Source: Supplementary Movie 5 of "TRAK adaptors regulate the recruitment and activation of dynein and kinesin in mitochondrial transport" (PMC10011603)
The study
The authors rebuild mitochondrial transport machinery from purified proteins, without cells, and image single molecules on microtubules fixed to glass. They test how TRAK adaptors and the mitochondrial protein Miro1 work with the motors kinesin-1 and dynein, and whether calcium changes this.

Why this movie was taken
It is the TRAK2 version of a three-colour assay also done with TRAK1. Rows: top, kinesin-1 heavy chain KIF5B (Alexa488, cyan); middle, TRAK2 (LD555, red); bottom, soluble Miro1 1-592 lacking its membrane anchor (LD655, magenta). Columns: left, short TRAK2 1-360; middle, longer TRAK2 1-532; right, TRAK2 1-532 with 2 mM calcium. The kinesin cofactor MAP7 (10 nM) is present. No microtubule channel is shown. Each exposure is 250 ms; the printed clock runs from 0.0 to 74.2 s over 100 frames, about 0.75 s apart. Scale bar 5 µm.

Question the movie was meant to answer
Do kinesin, TRAK2 and Miro1 move together along microtubules, and does this depend on TRAK2 length or calcium?

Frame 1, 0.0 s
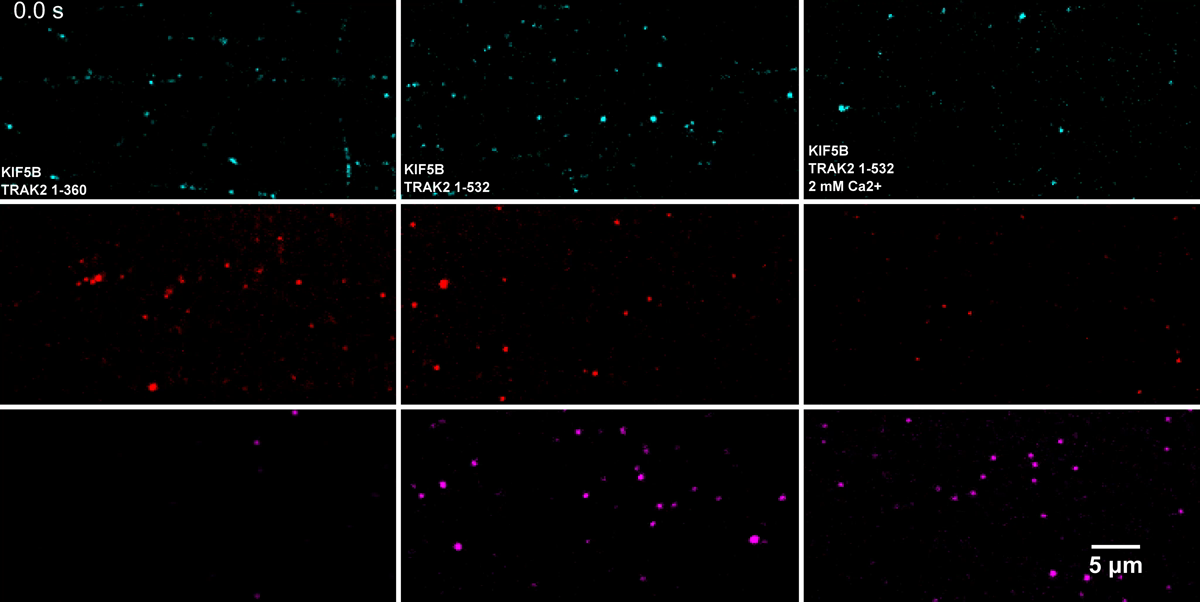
This is the motor end of mitochondrial transport, rebuilt without the mitochondrion. In cells, kinesin-1 walks toward microtubule plus ends using ATP, TRAK links it to the organelle, and Miro1, normally anchored in the outer mitochondrial membrane, holds TRAK there. Miro1 also has calcium-binding EF-hands, so calcium has been proposed to release or stall the motor. Here Miro1 is soluble, and MAP7 helps recruit kinesin to the microtubule. The test is whether all three proteins travel as one complex, whether TRAK2 needs residues 361-532 to carry Miro1, and whether calcium breaks the link. In TRAK1, the Miro1-binding motif maps to conserved residues 394-431 and binding does not depend on calcium (PMC10746525).

At the start, KIF5B is already bound: with TRAK2 1-360 its molecules line up in strings that betray the unseen microtubules. TRAK2 is present as scattered spots in all three conditions, fewest with calcium. Miro1 is almost absent with TRAK2 1-360 but plentiful with TRAK2 1-532, with or without calcium. TRAK2 is not what holds most of it, though: only about one bright Miro1 spot in sixteen sits on TRAK2 1-532, and none does with calcium, so most is probably bound to glass or microtubules directly. The larger, brighter spots are probably aggregates or several molecules together. One frame cannot show which molecules are walking; shared movement along the same track would be the evidence for a complex.

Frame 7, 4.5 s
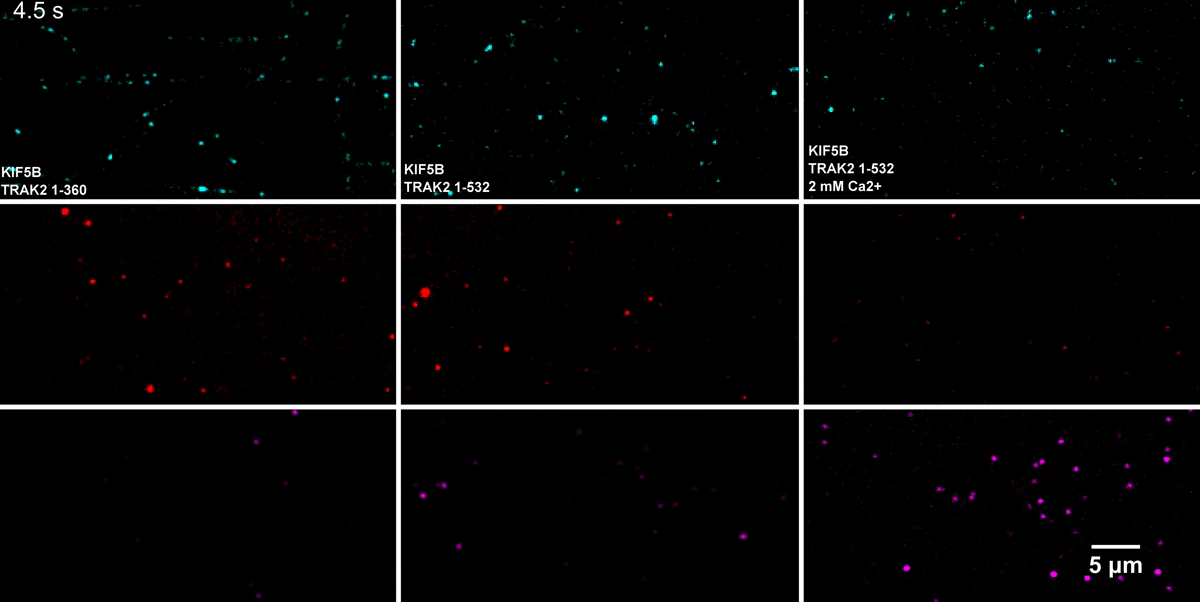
The motors are now visibly walking, and one TRAK2 particle appears to carry Miro1 with it. With TRAK2 1-532, a bright TRAK2 particle sits still for about two seconds, then advances roughly 2 µm at near 1 µm/s; a Miro1 spot splits from the bright Miro1 where the run began and keeps pace, while the rest of that Miro1 stays. A dim KIF5B at the starting site also stays behind, so the motor of this run is inferred, and the particle's brightness suggests several TRAK2 molecules.

KIF5B also progresses along tracks with TRAK2 1-360, and at least one KIF5B spot moves steadily with calcium, so calcium does not stop the motor itself. A dim Miro1 particle also moves in the TRAK2 1-360 field, advancing almost 4 µm one way from 1.5 to 4.5 s near the KIF5B-rich microtubule with no TRAK2 or KIF5B signal on it. Its speed suits a motor, but the motor and any adaptor are unseen.

Most Miro1 spots do not travel. Without calcium, many drop sharply together between the first two exposures while holding position, and the survivors then hardly fade. That argues against release, but a single step followed by a plateau fits a change of illumination at the start as well as photobleaching.

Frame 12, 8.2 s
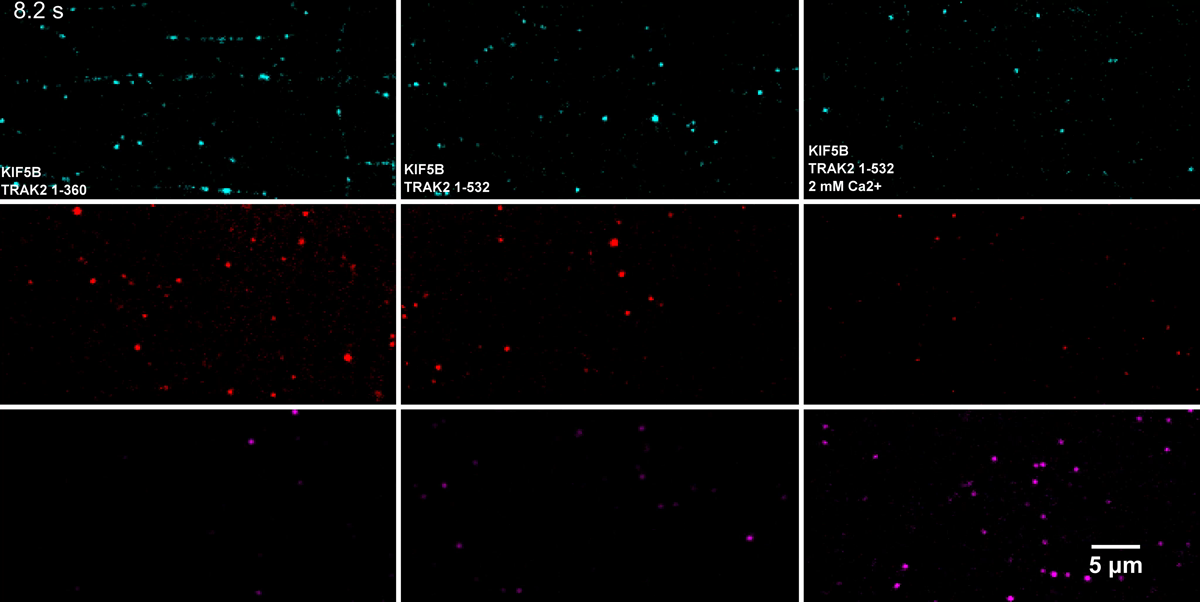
KIF5B is now seen carrying TRAK2 1-360. A bright KIF5B spot advances about 2.5 µm along one microtubule, near 0.7 µm/s, and a TRAK2 spot keeps pace throughout. No Miro1 accompanies them, so the short adaptor still binds a walking motor but, on this run, carries no detectable Miro1. The motor's brightness suggests several KIF5B molecules, perhaps recruited together with TRAK2. Elsewhere in that field the dim Miro1 particle slows to about 0.4 µm/s, still heading the same way without TRAK2 or KIF5B on it.

With TRAK2 1-532, the largest TRAK2 particle moves on toward the edge of the field, covering about 1 µm per exposure. A Miro1 spot shifts with it once, strengthening the case for a shared complex, then vanishes before TRAK2 does; bleaching or dissociation could explain that. Its motor remains unseen, while two bright KIF5B spots elsewhere stay fixed, probably immobile clusters.

With calcium, Miro1 remains abundant. Most spots hold position while others come and go, consistent with binding and release, but no clear three-protein run appears. Calcium's effect on transport is therefore still unresolved.

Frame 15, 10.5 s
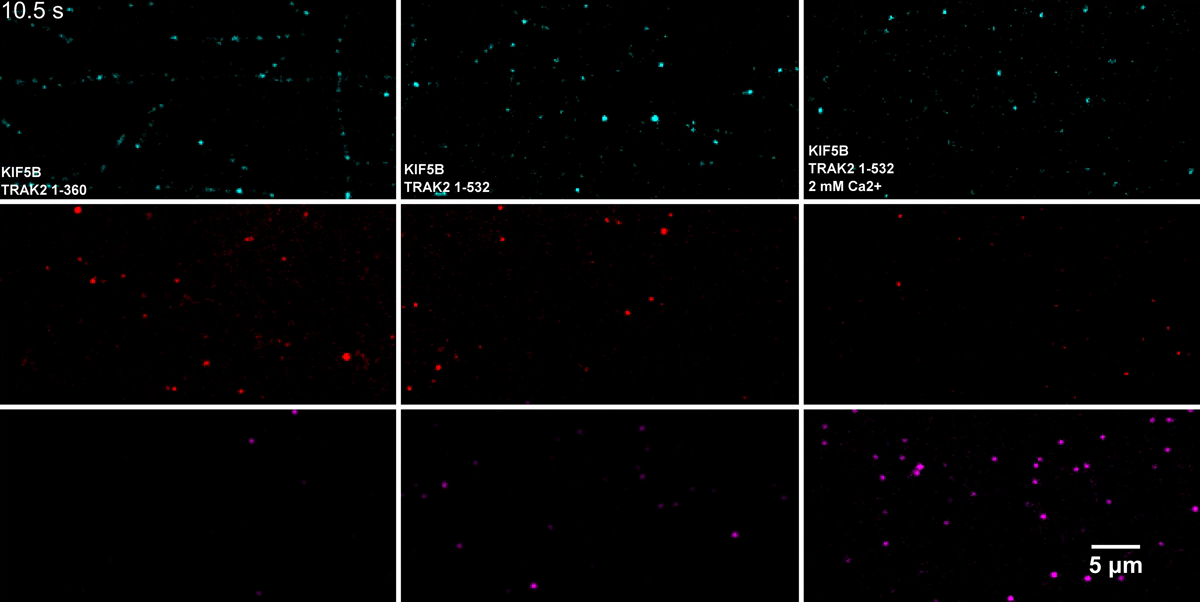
KIF5B is still hauling TRAK2 1-360: near the lower edge of that field, the two signals advance together by just over 1 µm in 2.25 s, about 0.6 µm/s, with no Miro1 alongside. Repeated pairing makes chance overlap unlikely. KIF5B also decorates one crossing microtubule more continuously, probably through MAP7-assisted recruitment.

With TRAK2 1-532, two Miro1 spots each shift about 1.5 µm in opposite directions, near 0.7 µm/s. The speed is motor-like, but each had been stepping back and forth along the same straight line just before, so one-dimensional diffusion along a microtubule explains them better than kinesin. Neither has a TRAK2 or KIF5B partner, so Miro1 probably holds these lines without the adaptor.

The brightest TRAK2 1-532 signal behaves differently, barely moving and then shifting several micrometres between exposures, too fast for kinesin. It is probably a diffusing aggregate or separate arrivals, which makes bright particles weaker evidence for transport.

With calcium, some Miro1 spots vanish and new ones land, but most stay put; no three-protein run is evident.

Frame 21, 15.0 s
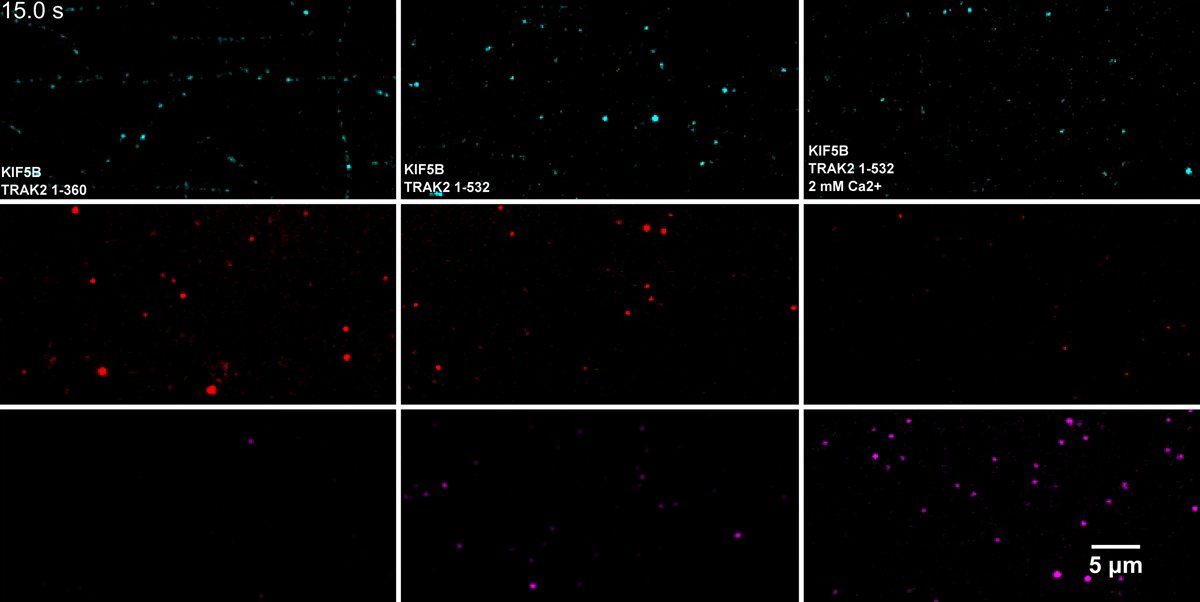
KIF5B is still carrying TRAK2 1-360 without Miro1. The pair near the lower edge of that field keeps in step for another 2.5 µm at about 0.9 µm/s, and then TRAK2 drops out of view slightly before the motor does. By then the pair has covered about 8 µm. Several other bright KIF5B spots on the oblique track hold position for a second or two, so bound motors are not always stepping. The dim Miro1 particle in this field resumes at about 0.7 µm/s in the same direction, again without visible partners, which makes unlabelled transport more likely than diffusion.

With TRAK2 1-532, one TRAK2 particle runs nearly 4 µm at about 1.2 µm/s, then almost stops. A KIF5B spot sits at its final position, which may mark the motor or an obstacle, but no Miro1 clearly made the trip. Elsewhere a KIF5B spot walks about 2.5 µm at nearer 0.6 µm/s with no visible TRAK2 or Miro1, so the motor also moves without detectable partners.

The two bright Miro1 spots wander and return along the same straight lines, as expected of diffusion along a microtubule.

With calcium, Miro1 keeps landing and leaving, but no three-protein run appears.

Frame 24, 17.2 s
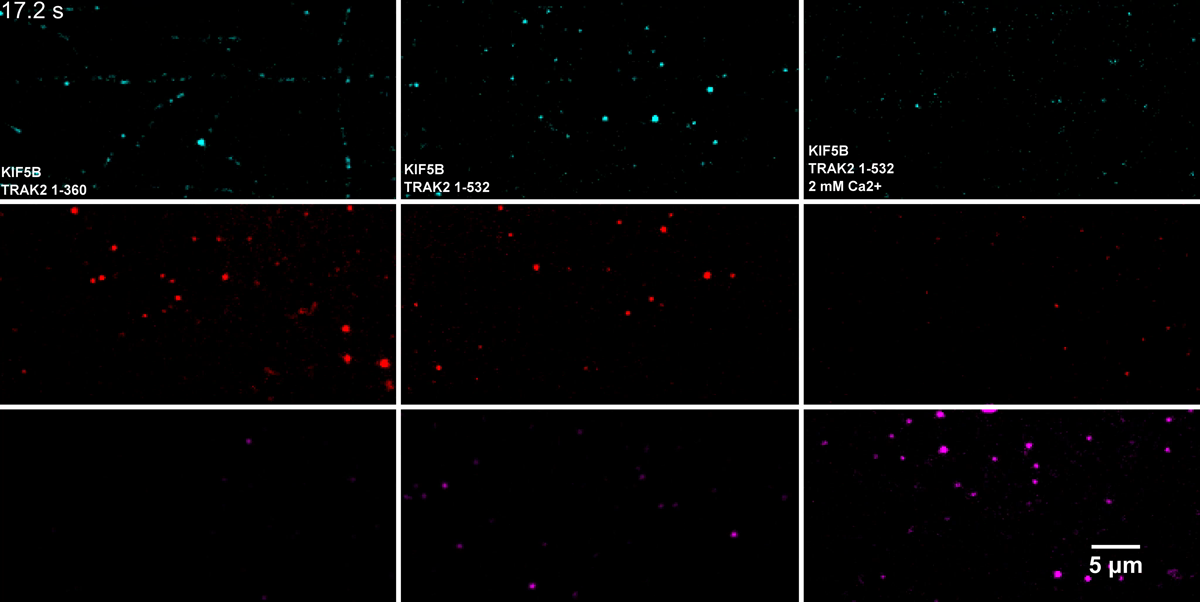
KIF5B keeps walking without detectable cargo. With TRAK2 1-532, one bright KIF5B spot, probably the lone walker noted before, steps steadily for about 1.5 µm at near 0.7 µm/s. No TRAK2 or Miro1 sits on it; a bright TRAK2 signal that appears during the run lies almost 2 µm away. Adaptor binding is therefore not needed for stepping here, perhaps because MAP7 recruits the motor, though an unlabelled partner would be missed.

With TRAK2 1-360, a large KIF5B cluster lands away from the obvious tracks and stays almost still without TRAK2. The biggest TRAK2 particles vanish and others appear elsewhere between exposures, behaviour expected of aggregates drifting in from solution.

The brightest Miro1 spot with TRAK2 1-360 coincides with a TRAK2 spot that is now stationary, and both had crept about 0.8 µm together by about 11 s. The short adaptor may therefore bind Miro1 occasionally, or both may belong to one loosely held aggregate. The dim Miro1 particle runs on for almost 2 µm, alone.

With calcium, several large Miro1 particles arrive and others leave, but none makes a clear run with TRAK2 or KIF5B.

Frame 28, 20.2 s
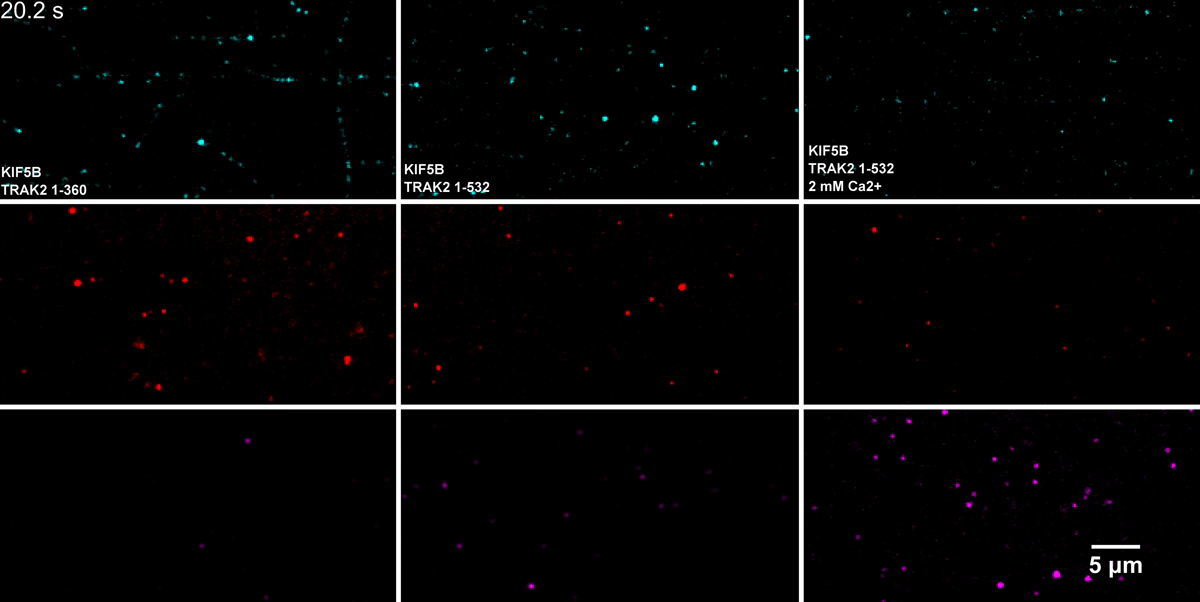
The short adaptor is moving again: a TRAK2 1-360 particle runs almost 3 µm in 3 s, advancing in the same direction at every exposure, roughly in line with the crossing microtubule that KIF5B decorates. That steadiness fits kinesin stepping, though I cannot pick out its motor and no Miro1 travels with it. Separately, the dim Miro1 particle advances over 3 µm at about 1.2 µm/s and nears the field edge. It has now gone some 14 µm in one direction near the KIF5B-rich microtubule, so Miro1 can be carried here, but by partners I cannot see.

All three proteins coincide at one stationary site in the TRAK2 1-360 field. TRAK2 brightens where the persistent Miro1 sits, and a bright KIF5B signal joins about 0.75 s later. None of them moves, so this could be a paused complex with weak Miro1 binding or a sticky aggregate; it is not evidence of Miro1 transport.

With TRAK2 1-532, the lone KIF5B walker continues at about 0.6 µm/s. The bright TRAK2 particle jumps sideways almost onto it, then pulls ahead by about 1 µm, so any contact was brief.

With calcium, Miro1 particles still arrive and leave without a clear three-protein run.

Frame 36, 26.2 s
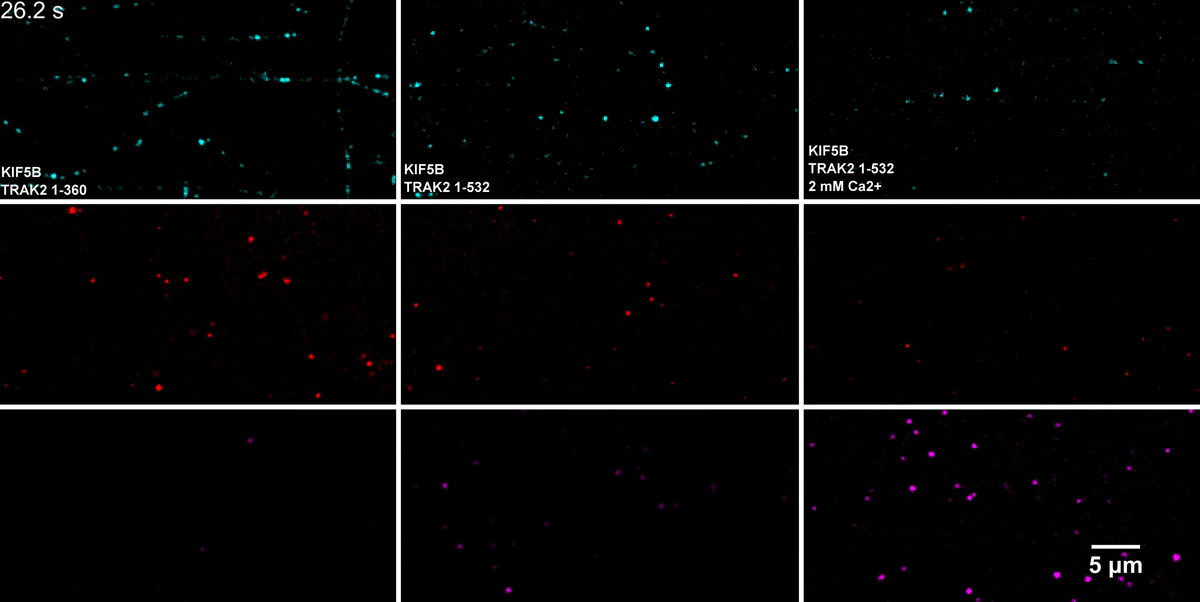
A TRAK2 1-532 particle now makes the clearest run of this longer adaptor. The bright particle that had drawn level with the lone KIF5B walker advances at every exposure, covering about 4.5 µm by 24.0 s at roughly 1.2 µm/s, then disappears. Such steady one-way travel fits kinesin stepping better than diffusion. The lone KIF5B follows the same line more slowly, near 0.4 µm/s, and falls over 4 µm behind, so it is not the particle's motor. The real motor is probably unlabelled or too dim, and nearby Miro1 spots stay put.

With TRAK2 1-360, one adaptor particle moves about 4 µm along the KIF5B-rich microtubule at 0.6-0.7 µm/s. KIF5B shifts about 0.7 µm away from the three-protein site while TRAK2 and Miro1 remain. This argues against a tight motor complex there, although one KIF5B could have replaced another.

With calcium, KIF5B gathers along one line. A bright Miro1 slides over 3 µm one way along a straight line at about 0.6 µm/s, with neither TRAK2 nor KIF5B on it. A hidden motor could do this, but so could diffusion along a microtubule. No three-protein run is evident.

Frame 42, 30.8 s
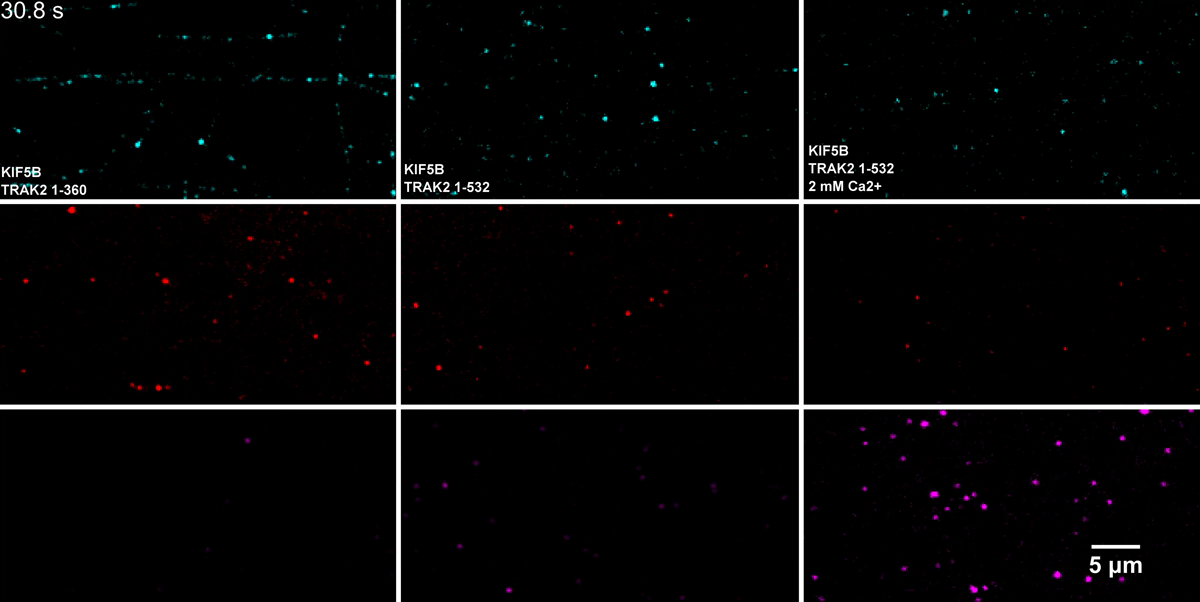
KIF5B-rich track now carries several TRAK2 1-360 particles at once. Two run more than 4 µm each in one direction at 0.8-1.0 µm/s, with KIF5B signal beneath them at most steps, although the track is crowded; a third travels the opposite way at about 0.6 µm/s with no KIF5B keeping pace. Opposite headings fit microtubules of opposite polarity, since kinesin-1 walks one way. None carries Miro1.

At the three-protein site the motor is separating from its presumed partners. KIF5B creeps a further 1.2 µm or so along its track, near 0.3 µm/s, while TRAK2 and Miro1 stay behind, so it was not tightly coupled to them.

With TRAK2 1-532, the lone bright KIF5B moves about 1.6 µm at 0.35 µm/s with no clear TRAK2 or Miro1 on it. Most persistent Miro1 spots stay put.

With calcium, a large Miro1 particle holds still for over two seconds, jumps about 2 µm in one interval, then stops. The Miro1 that slid along a line comes to rest and then backs up about 1 µm, which favours one-dimensional diffusion over a motor. Visible Miro1 far outnumbers TRAK2 here, so much of its binding is probably not through TRAK2.

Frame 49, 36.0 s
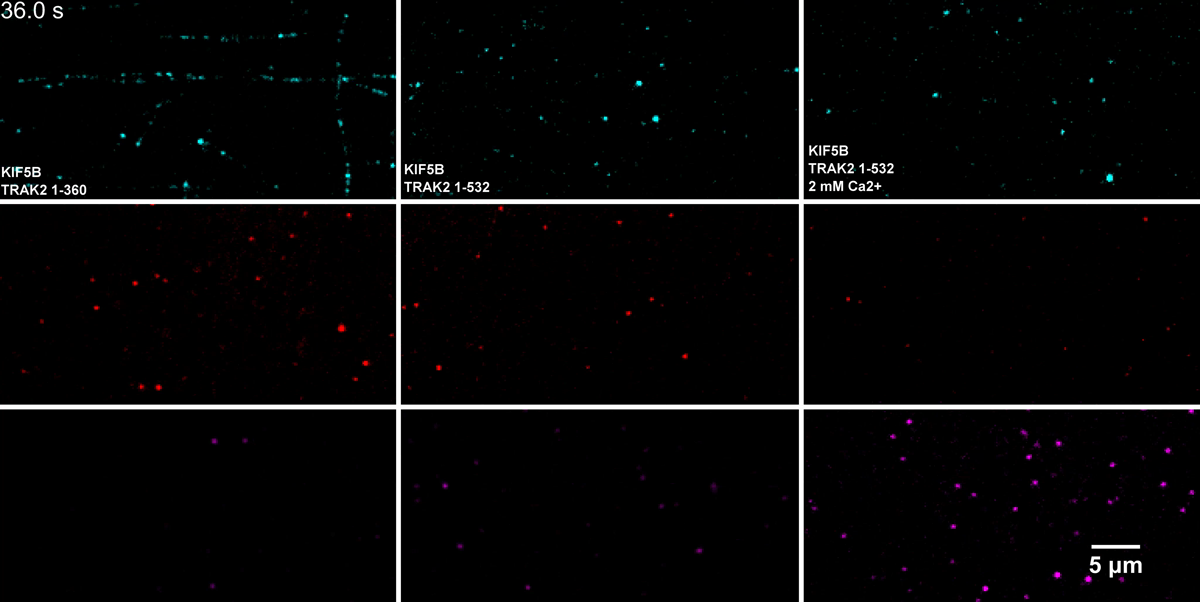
KIF5B keeps walking in 2 mM calcium. One bright KIF5B advances steadily for about 2 µm at 0.4 µm/s, with no TRAK2 or Miro1 alongside, so calcium leaves the motor working but this run says nothing about the adaptor link. A large Miro1 particle there wanders back and forth within about a micrometre, then disappears, as expected of diffusion or loose tethering.

With TRAK2 1-360, the leftover traveller on the KIF5B-rich microtubule covers another 3 µm near 0.6 µm/s, again without Miro1. No KIF5B signal keeps pace with it above the surrounding motors, so its own motor may be unlabelled. KIF5B also fills in along the crossing microtubule, and by 36.0 s a large TRAK2 has landed beside a KIF5B spot on it; whether they are coupled needs later movement. The KIF5B that left the three-protein site creeps on, while TRAK2 and Miro1 stay.

With TRAK2 1-532, the slow KIF5B covers roughly 1.4 µm without a detectable partner.

